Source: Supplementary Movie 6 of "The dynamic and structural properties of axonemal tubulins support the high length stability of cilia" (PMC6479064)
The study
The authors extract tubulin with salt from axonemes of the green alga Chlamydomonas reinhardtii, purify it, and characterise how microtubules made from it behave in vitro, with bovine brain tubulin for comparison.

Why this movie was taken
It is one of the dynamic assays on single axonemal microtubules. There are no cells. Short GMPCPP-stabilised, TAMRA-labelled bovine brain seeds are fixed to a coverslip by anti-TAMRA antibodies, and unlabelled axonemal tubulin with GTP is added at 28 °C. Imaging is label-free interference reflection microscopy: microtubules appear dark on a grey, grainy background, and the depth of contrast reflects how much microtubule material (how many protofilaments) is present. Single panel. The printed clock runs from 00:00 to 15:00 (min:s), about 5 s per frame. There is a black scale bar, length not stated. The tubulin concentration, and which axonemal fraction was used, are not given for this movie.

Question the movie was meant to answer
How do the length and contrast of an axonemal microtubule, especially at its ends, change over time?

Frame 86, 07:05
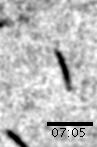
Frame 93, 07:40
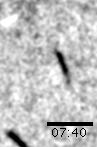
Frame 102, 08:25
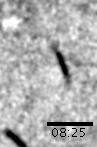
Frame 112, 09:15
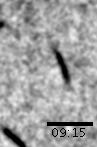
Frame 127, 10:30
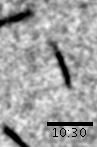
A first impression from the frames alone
Rescue by refilling an existing track, not by tip elongation. Seen: from about 08:35 to 10:30 full contrast advances along the pale tail, while the faint outermost tip stays nearly still. Inference: the surviving protofilaments act as a side template, so tubulin adds laterally and rebuilds the wall. Length measured at the outermost tip would miss both the loss and the rescue, so kymographs of tip position could undercount catastrophes in this tubulin.

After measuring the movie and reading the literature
Collapsed microtubule refills along its surviving strands
In one filmed event, an algal microtubule that partly collapsed kept a thin pale tail whose tip hardly moved while darker, fuller contrast crept back along it, an event the authors already plot and interpret in their Figure 4g.

What cannot be tested comes first: there is no z-series, no labelled tubulin, and the core is clipped at black. The mechanism below is therefore inferred, from one event in one microtubule.

A microtubule is a tube of about 13 protofilaments, and a catastrophe normally removes the whole end. Here, at frames 86-90, the darker contours retreat 7-14 px while the faintest tip gives up about 3 px. The pale tail left behind has two steps. From about frame 92 fuller contrast returns. With absolute thresholds, which resist the background drift, the dark front moves 2.5-3.2 px/min in frames 102-127 and the faint tip 0.3. Positions reach half-fill strictly in order from frame 96 to 129. So the observation is confirmed.

The interpretation is partly supported. An ordered front suggests that shortened protofilaments regrow from their retracted ends beside the survivors; it speaks against tubulin entering the sides of the whole tail at once. 'Refilling, not tip elongation' is thus too strong: it is probably elongation of the lagging strands. A raised tip zippering down onto the glass remains possible.

Speed does not settle the matter. The same end grew at 4.1-5.5, 1.6-3.0 and 0.5-2.2 px/min in three earlier windows. The refill falls within or a little above this range (6.0 px/min by half-fill).

None of five other movies repeats the event cleanly. Movie 5 fills a pale tail within about half a minute, without a catastrophe, and its outer part darkens all at once. In Movie 7 a curved remnant extends, and the dark region recovers mainly when it straightens. In Movie 8 the remnant is very faint at first, appears later and is never refilled. Movie 4 and four bovine catastrophes in Movie 2 show no pale tail. These results weaken any general claim for this tubulin.

The finding is already in the paper. Fig. 4g is evidently this event's kymograph, with its arrow on the refilled triangle. The Discussion says surviving protofilaments template new ones and allow fast recovery, and Fig. 5 draws it. Fig. 2, with the catastrophe counts, shows no rule for pale tails. Catch-up of lagging protofilaments is also known with EB3, CLASP and drugs.

What remains is a measurement: a tip-only reading would see a minority of this loss. The authors labelled it a catastrophe, so they did not miss this one; whether others were missed is untested.

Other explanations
1. A raised or curved tip settling onto the glass (IRM contrast depends on height). About 15%, raised after the checks on Movies 5, 7 and 8. FOR: the upper-left microtubule in this field turns white; straightening goes with darkening in Movie 7; a reviewer raised it. AGAINST: loss within a few frames and a slow ordered advance over about 2.75 min. A zipper-like settling would look the same. The authors answered with TIRF movies, which I did not open.
2. Lateral addition along the whole tail at once. Under 5%. AGAINST: strictly ordered half-fill times.
3. Background or display drift. Under 3% as sole cause: it is real and inflated the relative-threshold speed, but the front remains with absolute thresholds.
4. A second microtubule growing over the first. About 3%: signal returns to roughly its earlier level (15.6 before, 15.8 at frame 127), but clipping weakens this test.

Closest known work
Nearest is the source paper PMC6479064 (opened): same event, kymograph and template explanation; no separate front and tip speeds.
PMC6035287 (Aher et al. 2018, passages opened): 'tip repair', in vitro and in cells. Lagging protofilaments catch up with leading ones, the stretch between is dimmer and may curl; CLASP2 stabilises incomplete ends. It credits the earlier finding to Doodhi et al. 2016 (not opened). Differs: EB3, CLASP or eribulin, leading tip still growing.
PMC8713758 (passages opened): split comets when stalled protofilaments regrow, in 38-79% of catastrophe events in matching conditions, and counted as catastrophes, so the counting problem is already handled there. Differs: stabilising drugs.
PMC3260198 (abstract only): rescue at GMPCPP islands, a different mechanism.
Left as new: only the measured front and tip speeds and the ordered half-fill times in one event.

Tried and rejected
'Refill speed equals ordinary growth': withdrawn as stated, because growth at this end varied from about 0.5 to 5.5 px/min between windows. 'Refill 1.2-1.8 times faster than first growth' from relative contrast: not robust to absolute thresholds. 'Movie 7 repeats it': narrowed to ambiguous. 'Movie 8 leaves a stable remnant': weakened, it mostly reappears later. Uniform darkening of the tail: rejected by ordered half-fill. Protofilament counting: impossible, core clipped at 0. Lower-left microtubule as focus control: uninformative, its dark area grows from 118 to 187 px over the same frames while the background also darkens.

